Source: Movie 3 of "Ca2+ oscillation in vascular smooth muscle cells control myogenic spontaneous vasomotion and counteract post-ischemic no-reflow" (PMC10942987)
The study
The authors use two-photon microscopy through a cranial window in pentobarbital-anaesthetised adult mice to study brain arterioles, their smooth muscle cells (SMCs) and blood flow before and after a temporary stroke, made by blocking the middle cerebral artery (MCA) with a filament and then withdrawing it.

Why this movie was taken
It films calcium in SMCs of the same MCA region at two times, in an SMACreER:Ai96 mouse. Green is GCaMP6s, a calcium sensor made only in SMCs (brighter when calcium rises). Red is rhodamine B-dextran injected into the blood, filling the vessel lumen. Left panel: before stroke. Middle panel: after 2 h occlusion and 22 h reperfusion (labelled Occ.2h Rec.22h). The blue outline marks the SMC region measured. Right panel: its calcium trace, dashed for before and solid for after; trace scale bars 5% ΔF/F0 and 20 s. The printed clock runs from 1.08 to 108 s over 100 frames, about 1.08 s apart. No spatial scale bar is shown. The yellow and orange spots outside the vessels are not identified.

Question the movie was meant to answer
How does SMC calcium behave over time in this artery before stroke and after reperfusion, and does it differ between the two?

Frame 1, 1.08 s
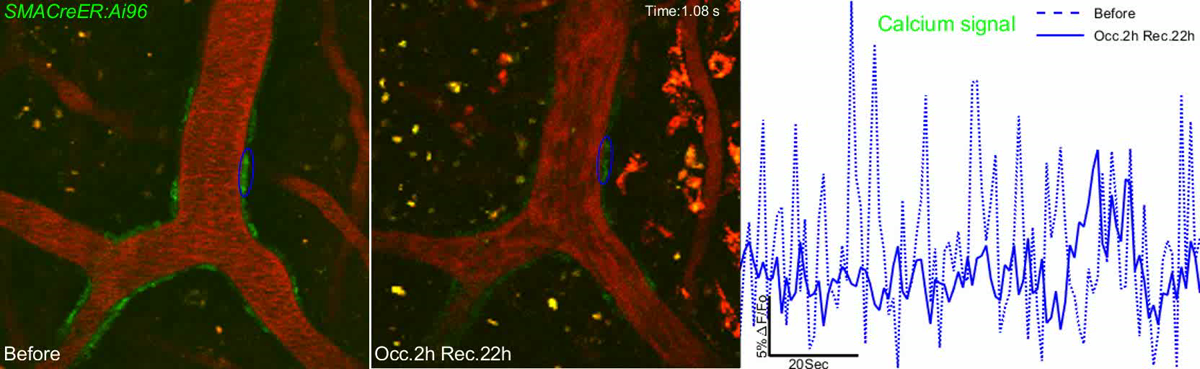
The smooth muscle cells (SMCs) of this branching MCA-territory artery form a contractile sleeve around the endothelium and set how much blood enters the cortex downstream. In arterial SMCs generally, calcium enters through voltage-gated channels and is released from internal stores; calmodulin then activates myosin light-chain kinase and the cell shortens. Rhythmic calcium rises can drive vasomotion. The experiment asks whether this signalling survives 2 h of ischaemia and 22 h of reperfusion.

Before stroke, GCaMP6s clearly outlines the SMCs along the trunk and branches. After reperfusion the same wall is fainter, including the measured patch, which could mean lower resting calcium, SMC damage or loss, or simply poorer optics or a different focus. Dextran fills the lumen in both sessions, so the artery is open to plasma; the trunk is about as wide as before, but the branch on the measured side is roughly a fifth narrower. Before stroke, blood cells are smeared into fine stripes along the scan lines whatever way a branch runs, as expected when they outrun the scan; afterwards they form streaks along the vessel axis, which probably means slower flow.

The trace, already drawn in full, shows frequent large transients before stroke, some exceeding 20% ΔF/F0. Afterwards the SMCs make mostly small fluctuations, with one cluster of larger rises late on: dampened, but not silent. Because ΔF/F0 is normalised, it cannot compare resting calcium. The bright material outside the vessels, more abundant after stroke, remains unidentified.

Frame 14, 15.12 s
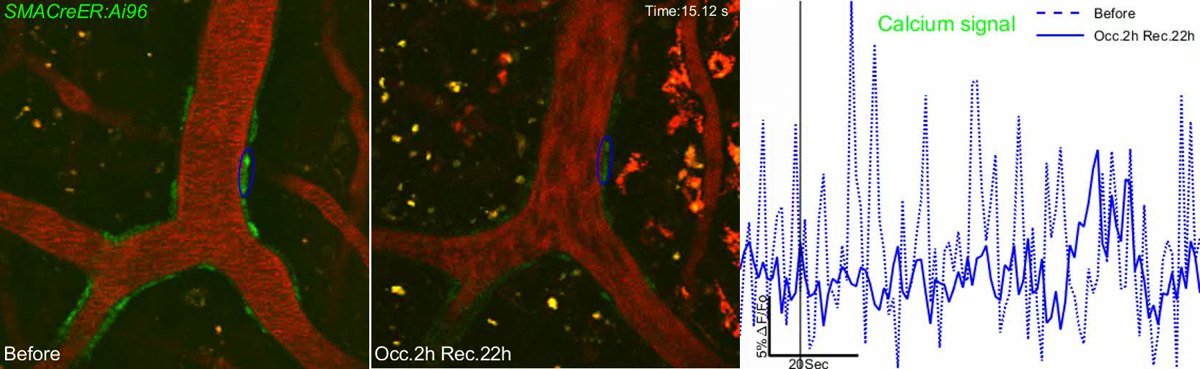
Before stroke, the measured SMCs fire two large, brief calcium transients, near 6.5 s and 14 s. Each is about 17% ΔF/F0 and collapses within one or two frames, so the cells quickly clear what enters or is released; a smaller rise of about 9% falls between them, near 10–11 s. Elsewhere on the same wall, GCaMP6s patches just downstream and on the opposite side of the trunk brighten, some at other moments and one alongside the 14 s transient, suggesting that neighbouring SMCs, or small groups of them, signal partly independently. The trunk and branches do not narrow with these events. Their lumen instead widens by a few percent over the first seconds, which could be slight relaxation or the focus settling.

After reperfusion, the measured SMCs fluctuate by only a few percent and no discrete flash stands out from the faint wall. Wavering this small is no larger than in tissue of similar brightness without SMCs, so it may be noise rather than calcium. Impaired channels, depleted stores or sustained depolarisation could each cause such quiet; the movie cannot choose between them. Blood still flows: the blood-cell shadows rearrange between frames, and small bright bodies, unidentified, appear briefly in the lumen. Loss of perfusion through this trunk is therefore an unlikely explanation for the quiet SMCs.

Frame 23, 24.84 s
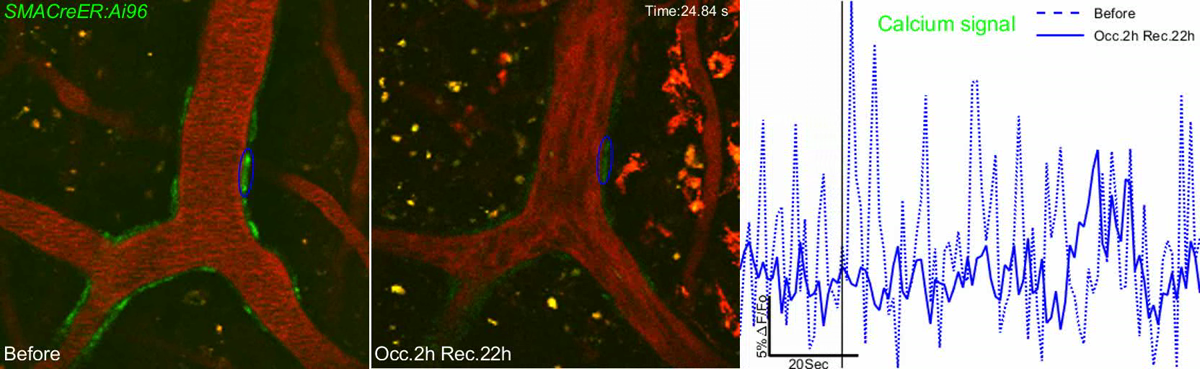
Before stroke, the measured SMCs complete another calcium cycle: after a minor rebound the signal falls to a trough around 17–18 s, climbs to a brief peak near 20 s (about 15% ΔF/F0 from trough to peak), then drops within a few seconds. The three largest peaks so far lie roughly 6–8 s apart, which suggests repeated release or entry alternating with pumping back into stores or out of the cell, but irregular heights and smaller rises in between argue against a strict pacemaker. While the measured cells sit in that trough, SMCs on the opposite trunk wall brighten, supporting partly independent signalling. The trunk still shows no narrowing.

After reperfusion, the measured SMCs only drift, dipping by about 7% ΔF/F0 near 20 s and recovering, which is hard to tell from noise. GCaMP6s remains visible in their wall, so some SMCs, or their remnants, persist; weak excitability or store release is plausible but untested. The lengthwise streaks keep rearranging, indicating continued flow.

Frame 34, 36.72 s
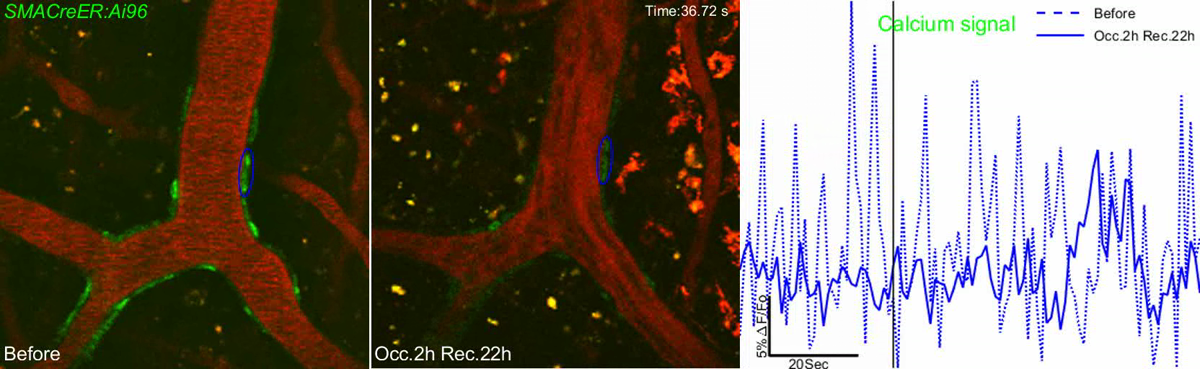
Before stroke, the measured SMCs produce their strongest calcium activity so far: two large transients near 27 s and 32 s, each about 25% ΔF/F0 from trough to peak, then a steep fall. Such speed suggests bursts of store release or channel opening with intact clearance, though the movie cannot separate the sources. SMCs on the opposite trunk wall rise along with the second transient, peak about a second later and go dark, then flash again at the current frame while the measured cells are low. A strip just downstream of the measured cells brightens near 35 s, as they are falling. Neighbours thus sometimes fire together and sometimes alone. The trunk lumen does not visibly narrow, even after these large events.

After reperfusion, the measured SMCs stay within a few percent. The main event is elsewhere: one small SMC profile at the corner where the trunk meets the opposite branch begins to brighten near 28 s, roughly doubles its GCaMP6s signal by 32 s and is still lit now, some 9 s later. This cell can raise calcium strongly and hold it far longer than the pre-stroke transients last, so the quiet measured patch does not represent the whole wall. The shifting plasma and blood-cell streams show that flow continues.

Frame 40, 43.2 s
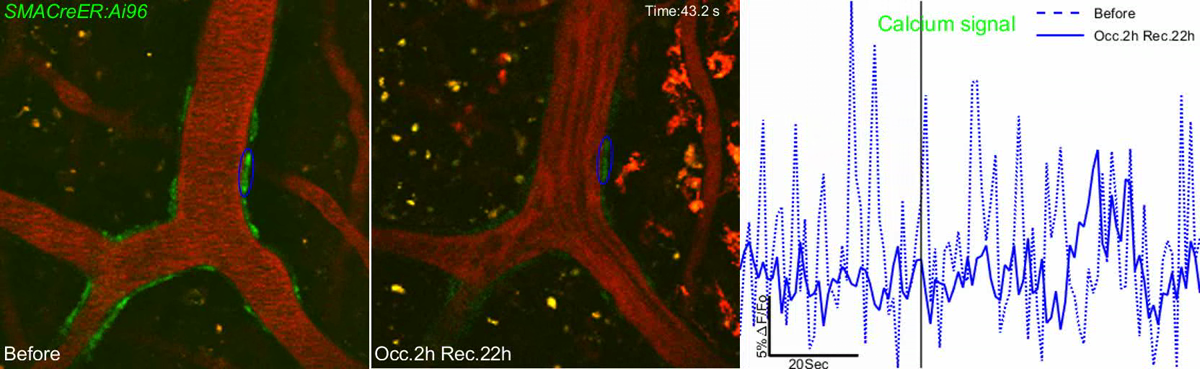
Before stroke, the measured SMCs reach a trough near 38 s, recover with a brief rise near 39 s, about 14% ΔF/F0, fall again and are climbing steeply at the current frame. A small and a large event so close together fit variable release or entry better than a fixed rhythm. The bright SMC patch on the opposite trunk wall goes dark within one frame, as the measured cells fall to their trough, but does not share their 39 s rise: the two patches clear together here yet do not fire together. The trunk lumen does not clearly narrow.

After reperfusion, the long-lit SMC at the opposite branch corner dims to its earlier level within about 3–4 s and stays dim, while the outlined wall barely changes. That local decay supports a real calcium transient over a focus shift, so at least some surviving SMCs can probably still clear calcium. The measured SMCs vary by only about 5–6%. Blood-cell streaks keep rearranging into parallel lanes, so flow continues.

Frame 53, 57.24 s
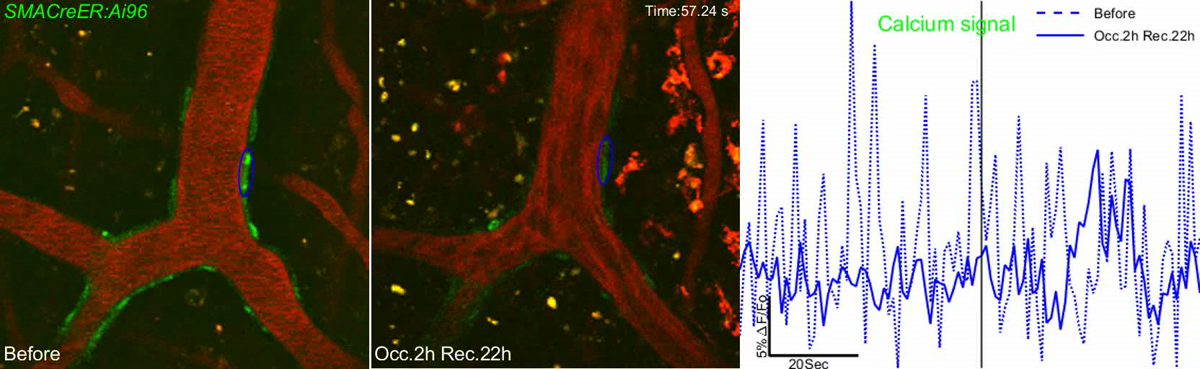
Before stroke, the measured SMCs finish one large calcium transient near 44 s and drop quickly. They then stay low with only small fluctuations for about 8 s, before firing again near 55–56 s, some 15–20% ΔF/F0 from trough to peak. The pause followed by a large event could reflect store refilling or recovery from channel inactivation, though neither is tested here. SMCs just downstream on the same wall brighten during this lull, so it is local. Trunk calibre does not clearly change.

After reperfusion, the same small SMC profile at the opposite branch corner that was active earlier lights up again from about 54 s and is brighter still now, more than double its resting signal, while the rest of the wall stays faint. Its dimmer centre could be the nucleus, if the sensor is largely excluded there. This surviving cell can evidently raise calcium strongly and repeatedly, but the rise does not visibly spread or narrow the lumen beside it. The measured SMCs dip near 46 s and drift up by only about 5–6%, so the damping is uneven between cells. Blood streams keep shifting.

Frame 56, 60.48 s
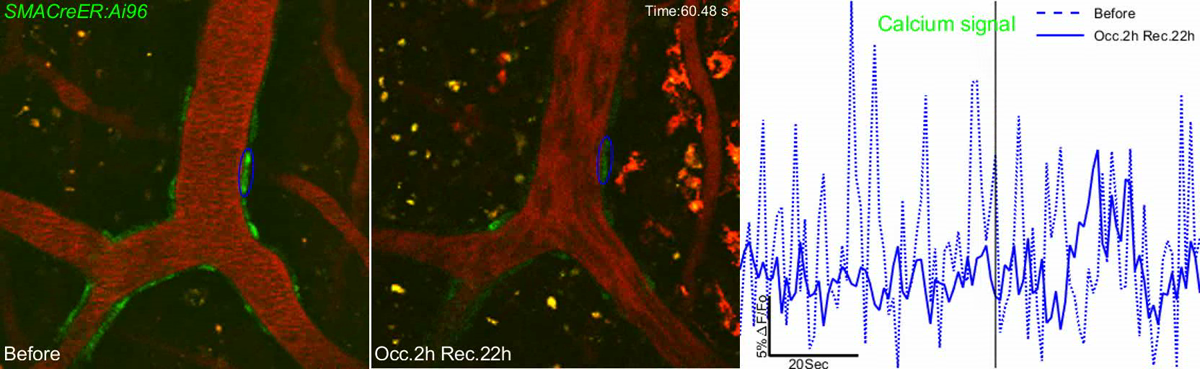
Before stroke, the measured SMCs fire a paired calcium event. After the 55–56 s peak the signal falls by about 13% ΔF/F0 to a partial trough near 58 s, then rebounds about 7% to a second peak at the current frame. This smaller rise begins before calcium returns to its usual low, so stores or channels may recover enough within 2–3 s to support another, weaker release or entry. That weakens the idea that a long refilling pause is always needed. The trunk does not clearly change calibre.

After reperfusion, the measured SMCs finish their slow upward drift near 58 s and slip back by about 4%, within their usual fluctuations. The SMC at the opposite branch corner stays bright throughout, having been lit since about 54–55 s, so its calcium probably remains raised for several seconds; slow clearance or sustained entry could explain that. Its neighbours do not follow. Blood streams keep rearranging, so flow persists.

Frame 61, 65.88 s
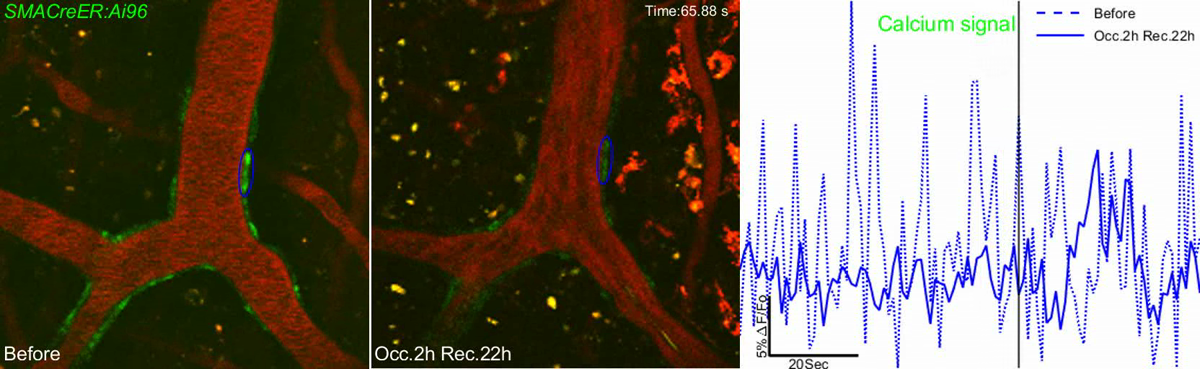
Before stroke, the measured SMCs run a full calcium cycle: the 60.48 s peak collapses by about 15% ΔF/F0 within one frame, then calcium climbs about 18% to a new peak at the current frame. So rapid clearance is followed by renewed release or entry within about 4 s, again without a long refilling pause. The SMCs just downstream fade as this patch peaks, consistent with local, out-of-phase signalling. Trunk calibre does not clearly change.

After reperfusion, the bright SMC at the opposite branch corner dims gradually from about 62 s, to roughly half of its rise, while the measured wall stays much the same. That local decay argues against a focus shift and shows its calcium rise is at least partly reversible. Having been lit since about 54–55 s, it recovers far more slowly than the measured pre-stroke SMCs, perhaps because of weaker pumping or prolonged entry, though one cell cannot establish this. SMCs of the small side branch beyond it begin to brighten slightly. The measured SMCs still vary by only about 5%, and shifting blood streams show continued flow.

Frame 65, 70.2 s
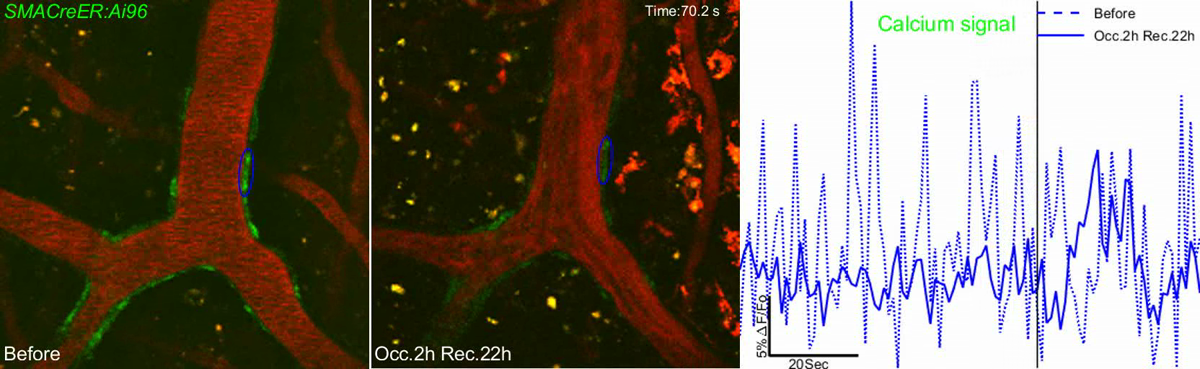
Before stroke, the measured SMCs clear the 65.88 s peak, losing about 19% ΔF/F0 by 68 s, then make a small, brief rise of about 10% near 69 s before falling again. As this patch dims, SMCs just downstream recover their brightness, and a patch on the opposite trunk wall near the fork lights up modestly near 69 s, with the small rise. Calcium is thus being cleared from one group of cells while it rises in another, with occasional overlap. This again fits local signalling better than one wave along the vessel. The trunk keeps its calibre.

After reperfusion, SMCs where the trunk meets the branch opposite the measured side brighten again over the last two frames, and the lit patch lengthens toward the trunk. The measured wall barely changes, so this is probably a real local calcium rise, perhaps recruiting an adjacent cell or another part of the same one. The measured SMCs still vary within about 5%, so their quietness again does not describe the whole wall. The plasma-rich lanes shift toward the measured side, so blood keeps moving.

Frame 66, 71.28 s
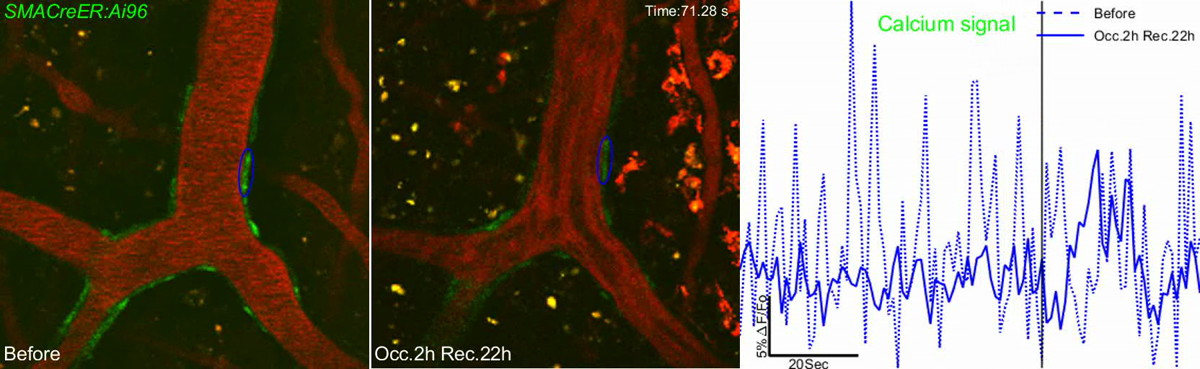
Before stroke, the measured SMCs finish clearing calcium and reach the trough that follows the 65.88 s peak. The patch on the opposite trunk wall, lit a moment earlier, goes dark in the same one-second step, while the cells just downstream keep their brightness; so two patches clear calcium together here and a third does not. No new SMCs light up and calibre does not change.

After reperfusion, the SMCs at the corner of the opposite branch stay bright for another frame, about 2 s after they lit, so this is more than a single-frame flicker. The lumen beside them does not visibly narrow. The measured SMCs rise by 2–3%, within their usual range. The clearest change is in the blood: one broad plasma-rich stream on the measured side gives way to several lanes, separated by darker, probably cell-rich streams that run on through the fork. Such layering suggests orderly, moving flow whose cell distribution varies from moment to moment. Sampling about once per second cannot give its speed or direction.

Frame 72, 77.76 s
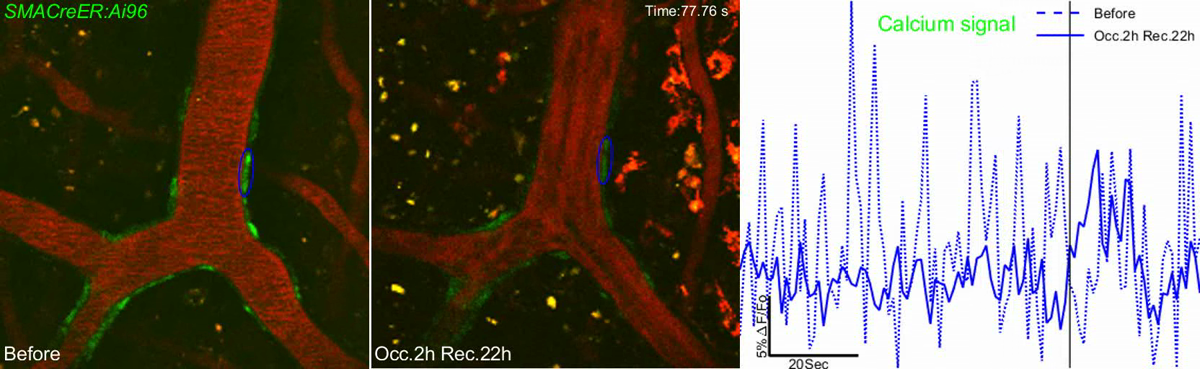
Before stroke, the measured SMCs fire a paired event: calcium jumps roughly 15–17% ΔF/F0 from the 71 s trough within about one frame, partly falls, then peaks again near 75–76 s before dropping about 10%. The second rise starts before full clearance, so release or entry can re-engage quickly. A patch on the opposite trunk wall flashes twice, near 73 s and 77 s, each time about a second after a measured peak. That could be coupling, but elsewhere the two patches do not keep step. The trunk keeps its calibre.

After reperfusion, the measured SMCs dip to a minimum near 75.6 s, then rise about 7% by the current frame. They are not alone: SMCs of the small side branch brighten steadily over this interval, as do those on the flow divider between the two main branches, and the outer wall of the branch on the measured side begins to light. A broad calcium rise is therefore probably starting around the fork. The corner SMCs dim by 73 s, then brighten again from about 75 s, so their activity comes in repeated rises. Nearby lumen does not visibly narrow, and the shifting blood lanes show continuing flow.

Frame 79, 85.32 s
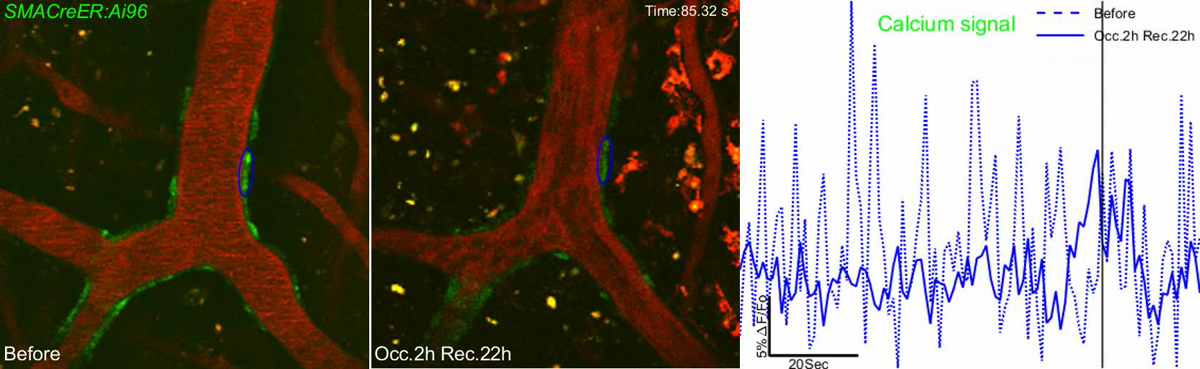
After reperfusion, a slow calcium rise now involves much of the artery wall. SMCs on the flow divider, the small side branch, both sides of the measured-side branch and the wall just downstream of the measured patch all brighten over these 8 s; the outer wall of that branch peaks near 80–81 s and fades, while most of the rest stay up. The measured SMCs take part: from the 75.6 s minimum their trace climbs about 15% ΔF/F0 in steps to a peak at 84.24 s, then loses about 8% within the next frame. Building over 8–9 s in many cells suggests a shared drive or gradual entry, unlike the brief, scattered pre-stroke transients. The bright bodies outside the vessel change by only a few percent and the corner SMCs fade, so calcium is a better explanation than a focus shift, though a small shift is not excluded. The lumen does not narrow measurably, and shifting blood lanes show continued flow.

Before stroke, the measured SMCs pass through a lull: calcium bottoms out near 81 s and rebounds weakly, then jumps about 10% at the current frame, ending the pause. The two sessions were filmed separately, so their relative timing means nothing.

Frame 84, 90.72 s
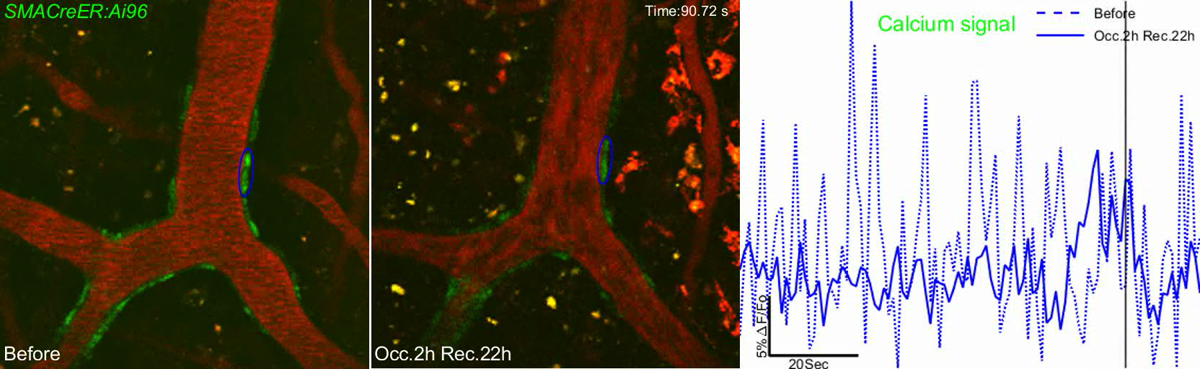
After reperfusion, the measured SMCs hold their calcium raised instead of returning to rest. From the 84.24 s peak the trace falls about 9% ΔF/F0 to a partial trough near 86 s. It then rebounds, dips and climbs again to a second, slightly lower peak around the current frame. Release or entry therefore seems to restart before clearance is complete, so overlapping events probably make up this cluster; slow removal alone would not produce renewed rises. The flow divider, the side branch and the wall just downstream also stay bright, so these fluctuations ride on the raised calcium shared by much of the wall. SMCs at the opposite branch corner add a brief rise of their own from about 87–88 s, strongest on the trunk side. Neither the trunk nor the branches narrow visibly, and changing blood lanes show continued flow.

Before stroke, the measured SMCs fire a transient of roughly 10%, peaking near 87.5 s, only about 2 s after the one that ended their lull, and then clear it. Their sharper cycles still contrast with the prolonged post-stroke elevation.

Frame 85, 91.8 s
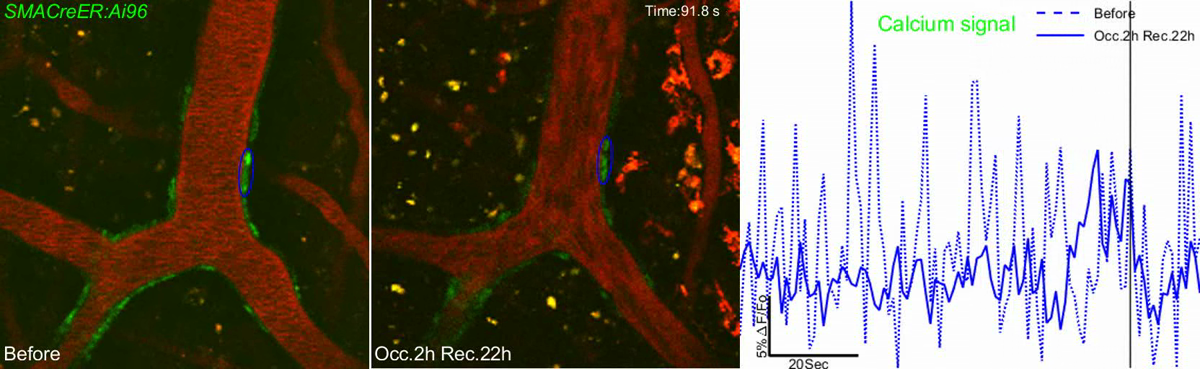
After reperfusion, the measured SMCs keep their calcium near the second peak for another frame: the trace is almost flat, and GCaMP6s in the outlined wall stays bright. Release or entry and removal are therefore probably close to balanced for about a second. SMCs on the flow divider, in the side branch and just downstream also stay bright, so the wall-wide rise persists, while those on the trunk side of the opposite branch corner dim a little. The lumen does not narrow.

Before stroke, the measured SMCs reach the peak of a steep rise, roughly 12% ΔF/F0 above the preceding low, with no visible calibre change.

The clearest post-stroke change is again in the blood: a broad plasma-rich region in the trunk breaks into narrower lanes that run through the fork. Blood cells are still moving and redistributing, although this sampling cannot show whether flow is normal.

